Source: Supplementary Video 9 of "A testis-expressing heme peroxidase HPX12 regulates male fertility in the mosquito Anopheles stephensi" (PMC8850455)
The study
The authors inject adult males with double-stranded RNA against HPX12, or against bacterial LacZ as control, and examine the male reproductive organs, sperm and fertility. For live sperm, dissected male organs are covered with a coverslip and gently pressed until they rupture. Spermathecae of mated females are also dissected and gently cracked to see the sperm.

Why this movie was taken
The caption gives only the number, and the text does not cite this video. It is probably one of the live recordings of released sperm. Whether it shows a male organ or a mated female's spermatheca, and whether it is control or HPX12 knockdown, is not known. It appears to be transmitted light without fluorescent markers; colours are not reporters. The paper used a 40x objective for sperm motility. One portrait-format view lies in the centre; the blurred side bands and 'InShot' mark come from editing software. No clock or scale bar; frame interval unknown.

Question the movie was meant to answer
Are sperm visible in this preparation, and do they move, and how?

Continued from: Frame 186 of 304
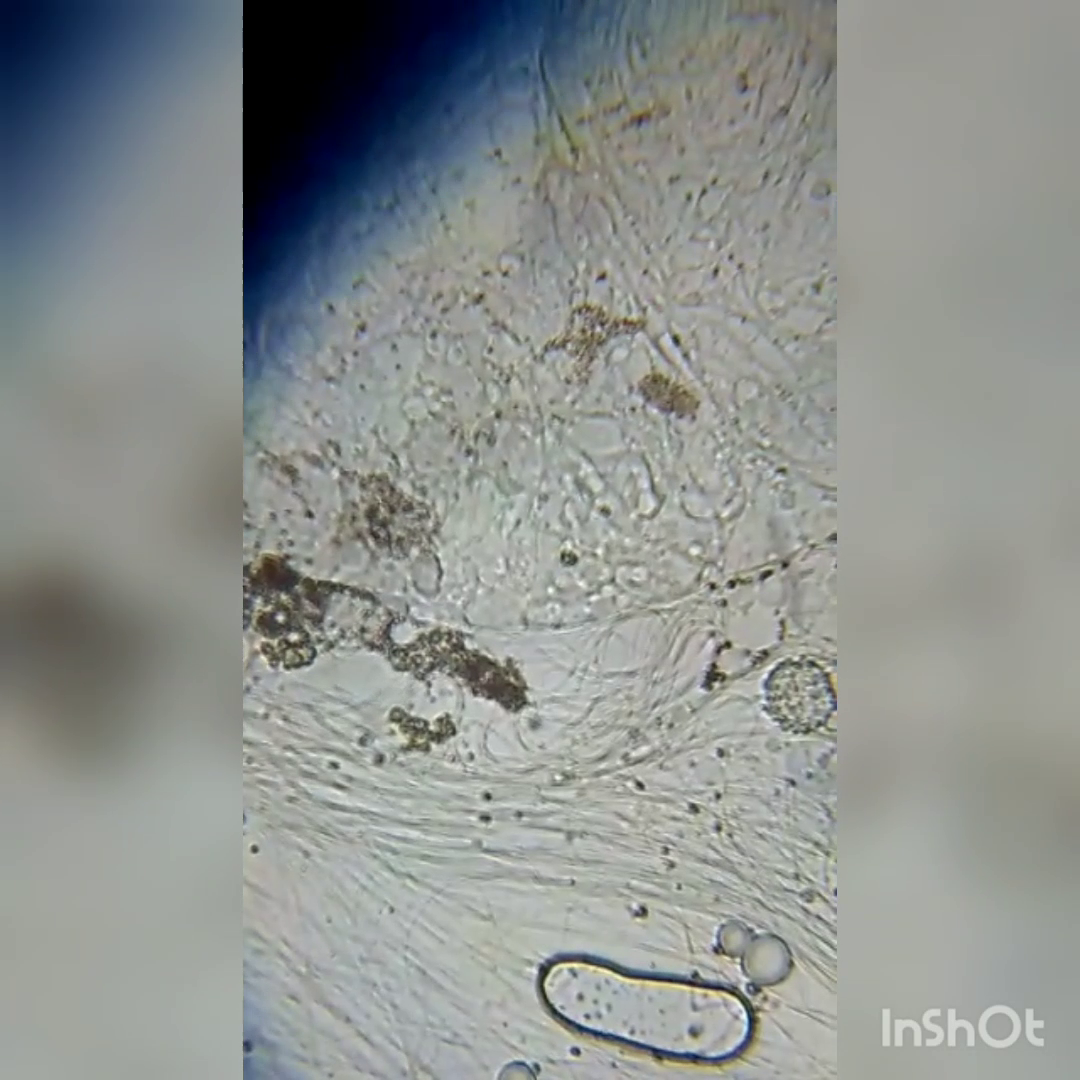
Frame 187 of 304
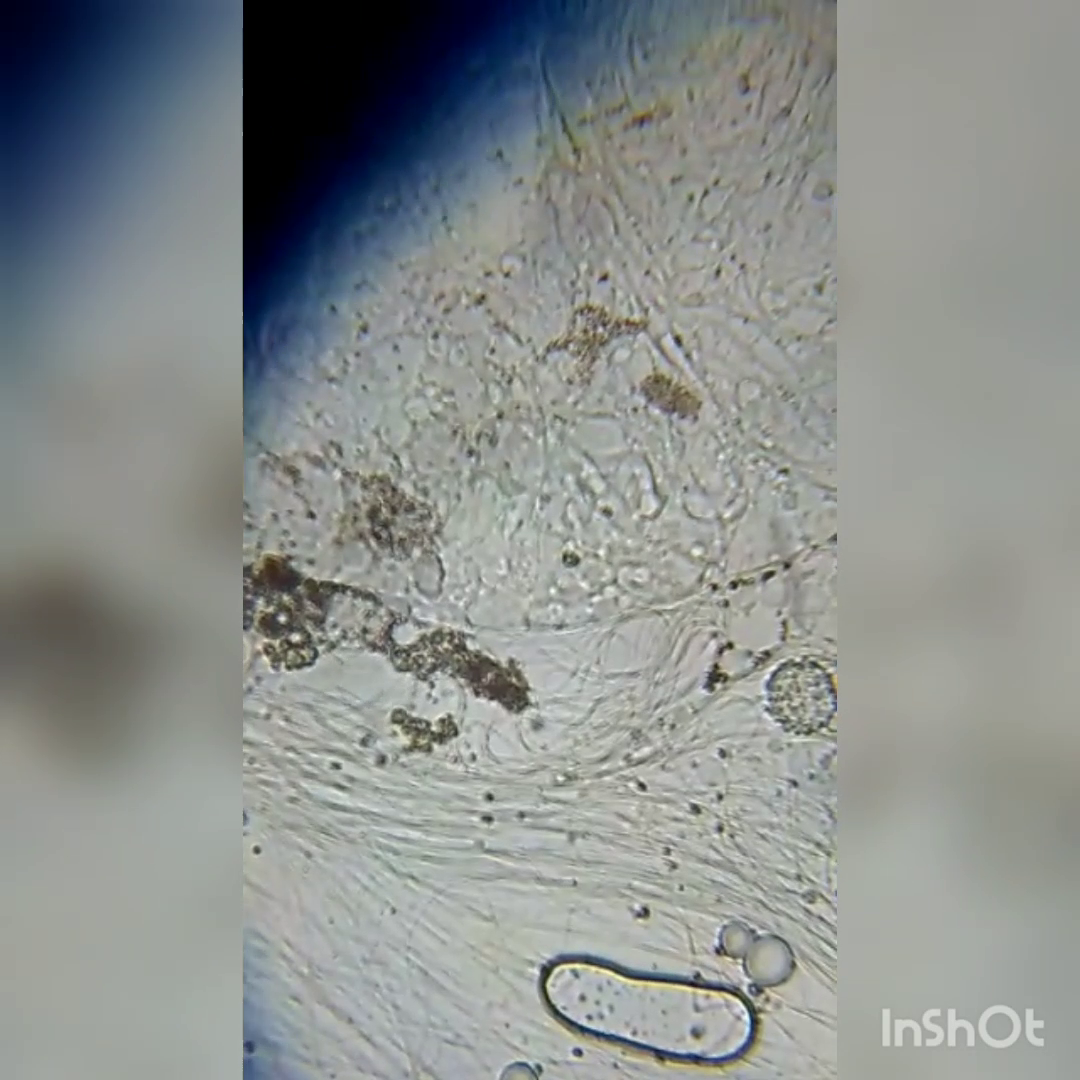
Over this single frame step, granules in the clear pocket below the longest clump still shift by a small amount that nothing else shares, so the probable flagella there are evidently still stirring them. The pocket's threads also creep slightly. The cell clumps, the rounded granular body, the embedded granules and the motorless bubble all make nearly the same very small shift and keep their spacing, so the slide or camera moved. Both filament sets go with them: the main bundle keeps its parallel sweep, and the strands beyond the vesicles still gather and splay as before. The fine threads below the longest clump's tip keep their arrangement.

The largest change is the alignment shadow creeping back over the edge of the vesicle-rich material; the granules there are dimmed, not lost or moved. With the treatment unknown, stirring in the pocket says nothing about HPX12 loss.

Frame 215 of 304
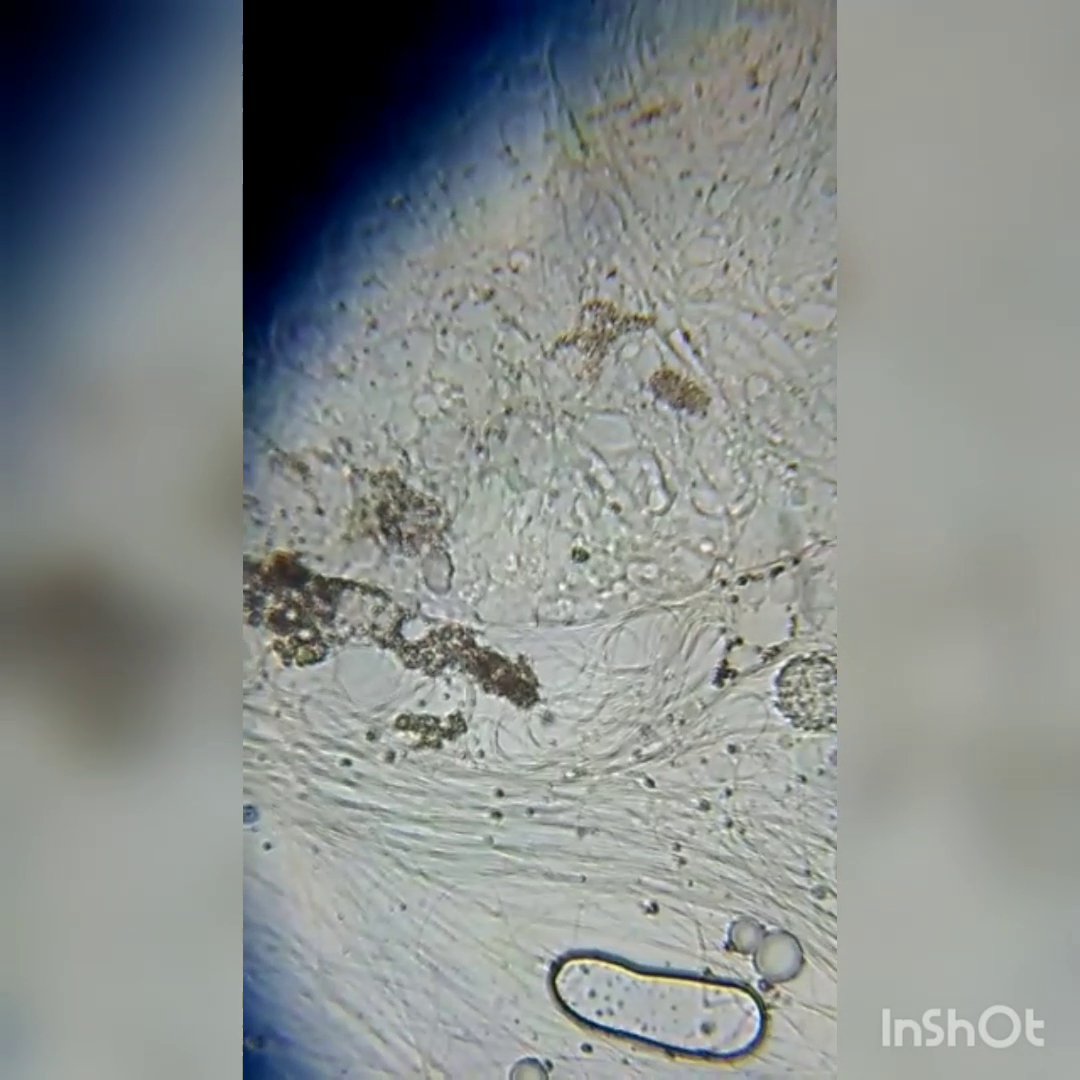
The probable sperm tails in the clear pocket below the longest clump go through a large change of shape, a clear sign that some are beating. Long threads slanting across it sweep aside, one crest after another passing from the clump toward the bundle and toward the clump's tip, until they settle into a broad round arc that borders the pocket. The loose granules spread apart. The small clump below is pushed too: its outermost rounded granule swings by about half its own width, turning a bent clump into a straight one while the rest stays put. Waves driven by dynein along several tails, pressing on whatever lies beside them, would produce all of this.

Elsewhere the packed bundle remains passive. Cell clumps, embedded granules, the rounded granular body and the motorless bubble make one small shared shift, mostly late in the interval, and keep their spacing, so the slide or camera moved. The broad loops beyond the longest clump's tip stay in place throughout and only gain contrast, as do oval outlines in the vesicle-rich material.

No tail leaves the pocket, so the beating brings no net swimming. Room to move, rather than a difference between sperm, may decide which ones can beat visibly.

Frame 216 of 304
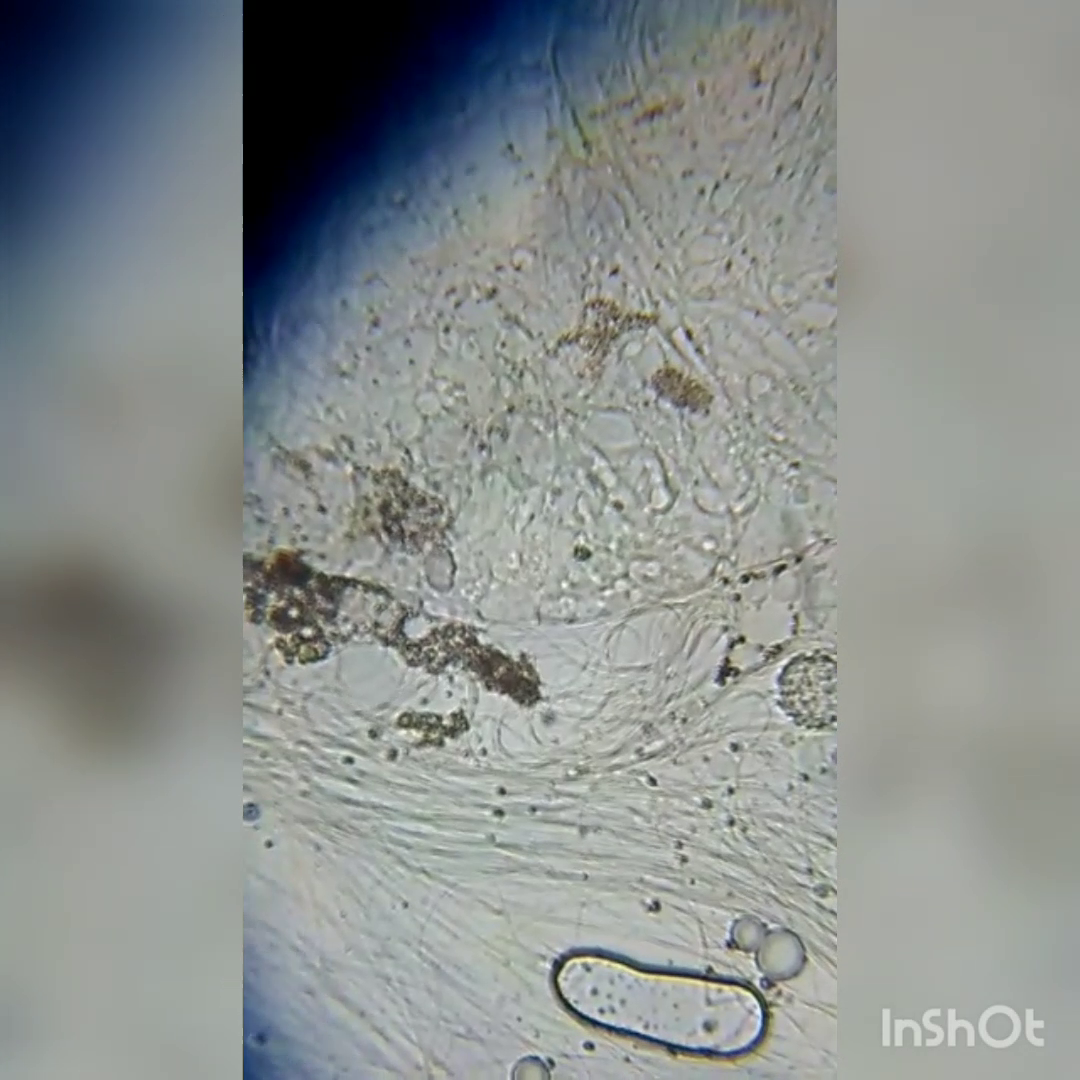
The probable sperm tails hold nearly the same form over this single frame step. The round arc bordering the clear pocket below the longest clump creeps only slightly, as expected of a slow wave seen one frame apart. It persists in the next frame, so it is a real thread or group of threads and not flicker. The cell clumps, embedded granules, rounded granular body and motorless bubble make the same very small shift and keep their spacing, so the slide or camera moved, and both filament sets go with them.

The broad loops beyond the longest clump's tip persist in the same place.

The alignment shadow crept slightly further over the vesicle-rich edge, dimming granules that stayed in place. The step says nothing new about beat strength or any HPX12 effect.

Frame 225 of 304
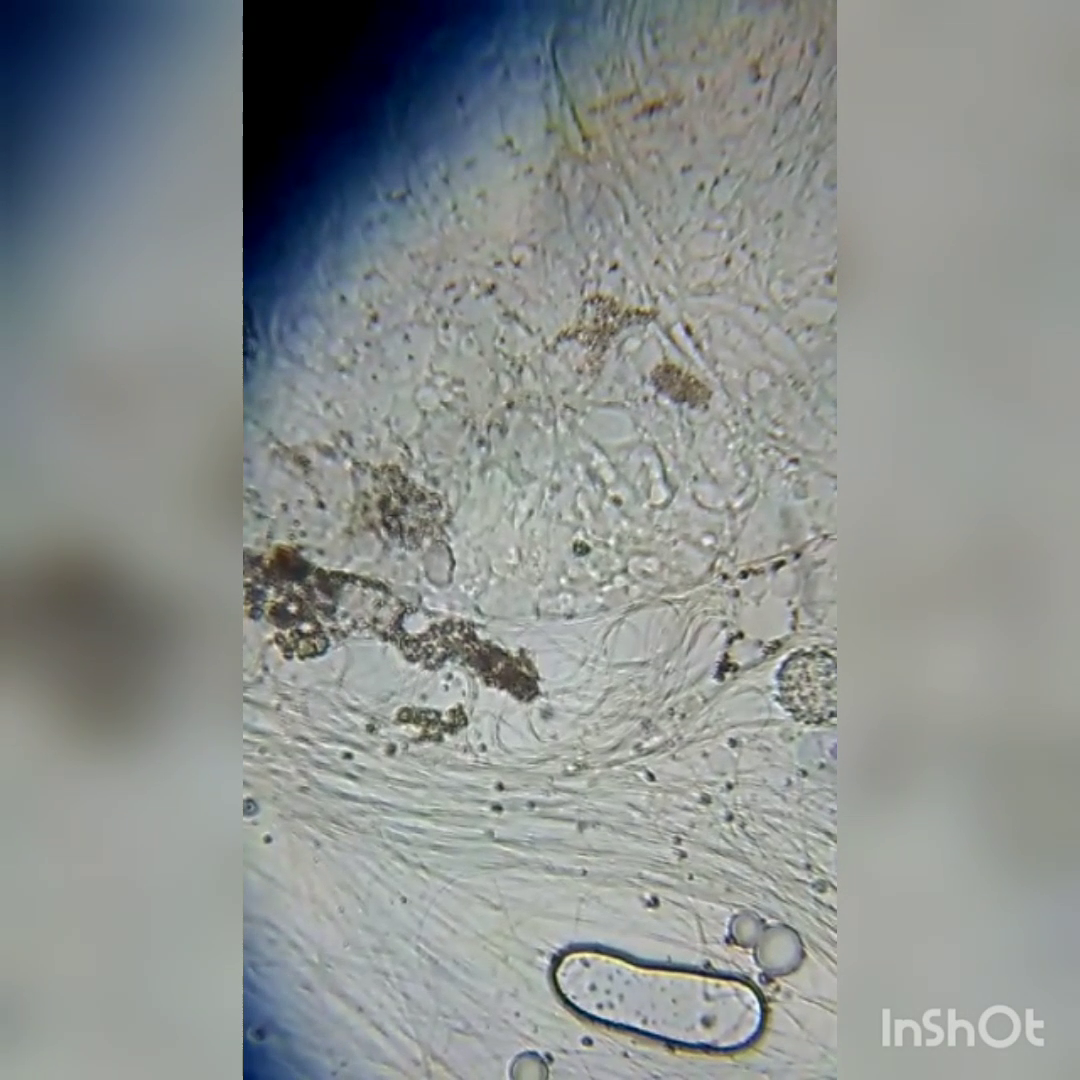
The arc of probable sperm tails bordering the clear pocket below the longest clump moves inward, toward the clump's tip, over this interval, while everything around it stays put. The thread on the pocket's outer side shifts by several times its own thickness and bends, and the loose granules at the inner end move against the fixed clumps. This is another slow bending wave, probably driven by dynein.

The cell clumps, embedded granules, round droplets, rounded granular body and motorless bubble make one small shared shift and keep their spacing, so the slide or camera moved, and both filament sets go with them. The broad loops beyond the longest clump's tip keep the same form relative to those landmarks, so tails there are held still.

Faint curved streaks at the alignment shadow's edge, beside the vesicle-rich material, could be more threads, but shading and compression make them unreliable. Any HPX12 effect remains unresolved.

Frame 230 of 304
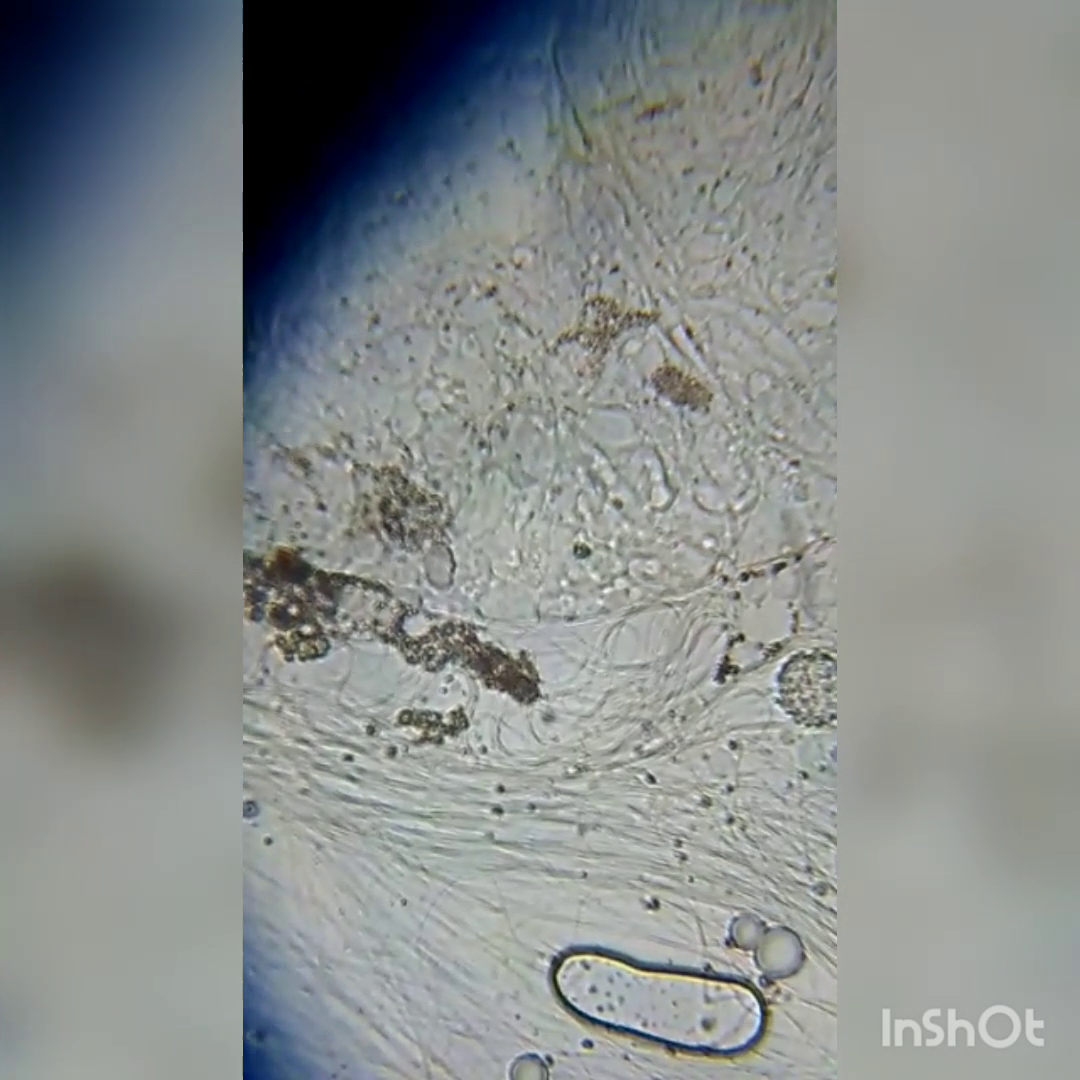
The probable sperm tails in the clear pocket below the longest clump keep creeping over these five frame steps, while little else moves. The thread on the pocket's outer side changes its bend, and the loose granules at the inner end shift slightly. The cell clumps, embedded granules, rounded granular body, droplets and motorless bubble stay almost fixed, with only a very small shared shift, so stage movement does not explain this; slow flagellar bending probably does. The main bundle keeps its parallel sweep, and the broad loops beyond the longest clump's tip keep the same form, as passive, tangled threads would.

The alignment shadow advanced over the vesicle-rich edge and then partly withdrew, and the granules beneath reappeared in place. The faint curved streaks at its edge were lost as the shadow advanced, and only vague ones returned as it withdrew. That fits poorly lit threads or compression, and is not evidence of motile sperm there. Any HPX12 effect remains unresolved.

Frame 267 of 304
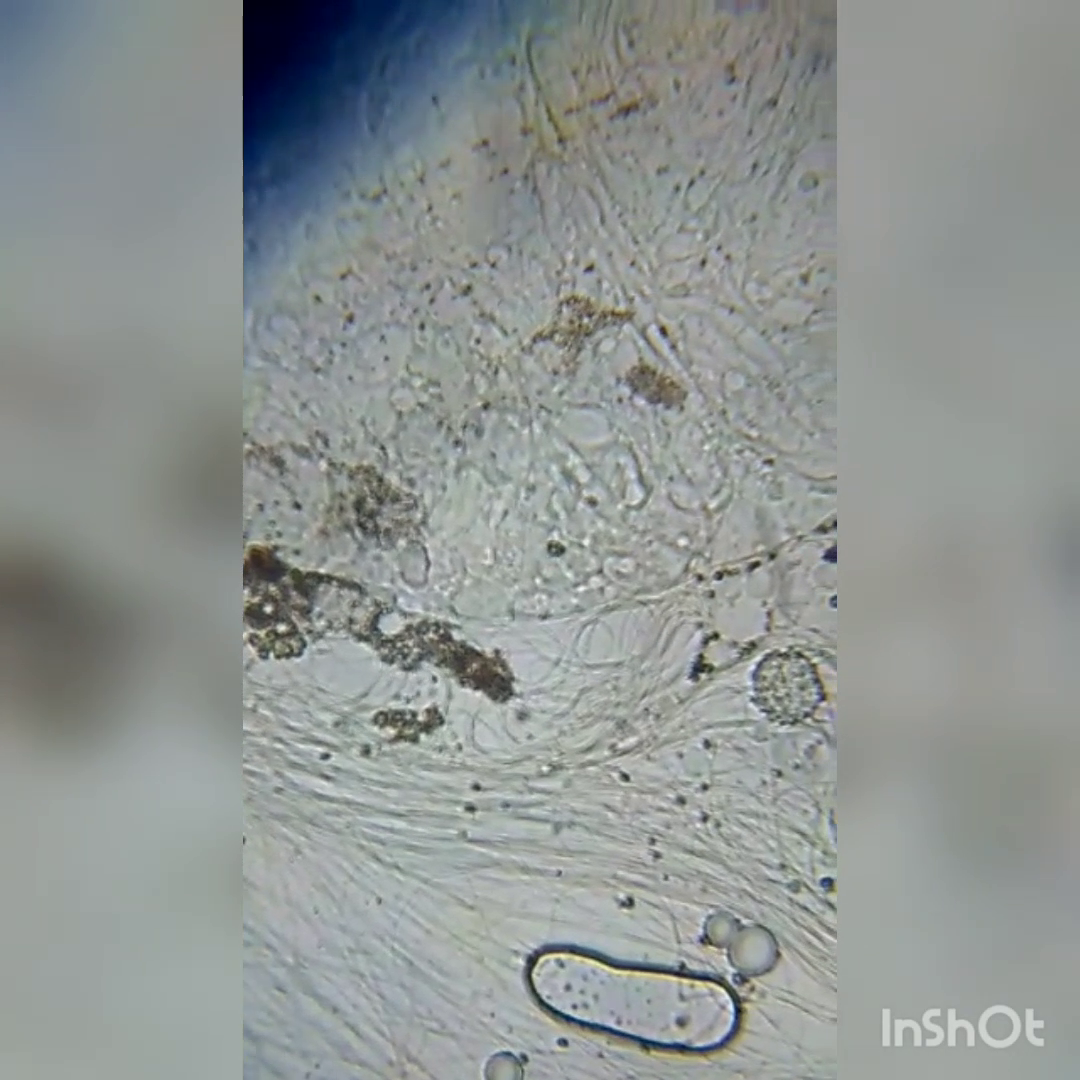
Threads in the clear pocket below the longest clump continue to bend through this longer interval, with new arcs forming and sweeping toward the clump's tip. The loose granules at its inner end are repeatedly rearranged, and the outer end of the small clump shifts a little. The stirring has not stopped, so some flagella probably still have ATP to power dynein.

Around the pocket the probable tails are carried passively. Clumps, embedded granules, droplets and the motorless bubble barely move at first, then shift together near the end with their spacing kept, as expected if the slide or camera moved. Relative to them, the broad loops beyond the longest clump's tip and the arcs beneath it keep the same form, so beating there, if any, is too weak to see.

The shared shift brings the whole granular body into view. Its closed, rounded outline is packed with even, rounded granules, supporting an intact cell or cell cluster, although germ-cell cyst and fat-body cell remain undistinguished.

The faint curved streaks near the alignment shadow, which I had judged unreliable, reappeared and stayed roughly in place for much of the interval, so still threads are now somewhat more likely. The treatment remains unknown.

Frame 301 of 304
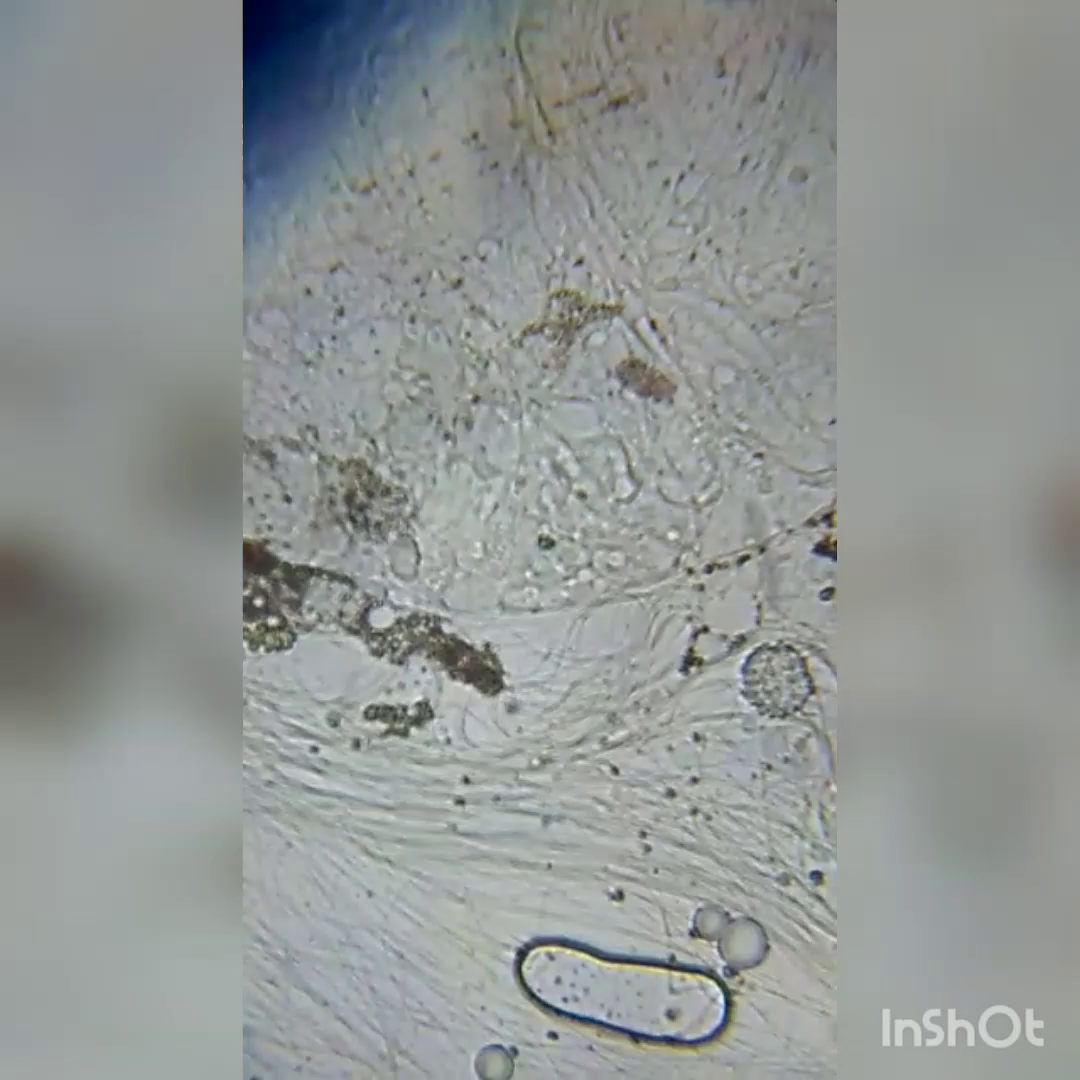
Some probable sperm tails are still beating as the clip nears its end, all of them in the clear pocket below the longest clump. Arcs form across the pocket and sweep down to its lower edge, where they gather into one long curved thread, and the loose granules change places. The waves pass but the tails stay, so they beat without swimming away.

The cell clumps, embedded granules, rounded granular body, droplets and motorless bubble jog slightly back and forth, ending with a small shared displacement and unchanged spacing, as when the slide or camera is nudged. Against them, the parallel bundle keeps its sweep, and the loops beyond the longest clump's tip hold their place until they fade at the end. Other fine tails and granule edges soften too, so lost focus or compression explains this better than flagella uncurling.

Overall, long threads that bend by themselves make sperm flagella the likeliest reading, though no head is seen. Packing, adhesion to the glass, immaturity, lack of activation, injury or death could each leave the great majority still. With treatment unknown, neither the local beating nor the wider stillness can be assigned to HPX12.

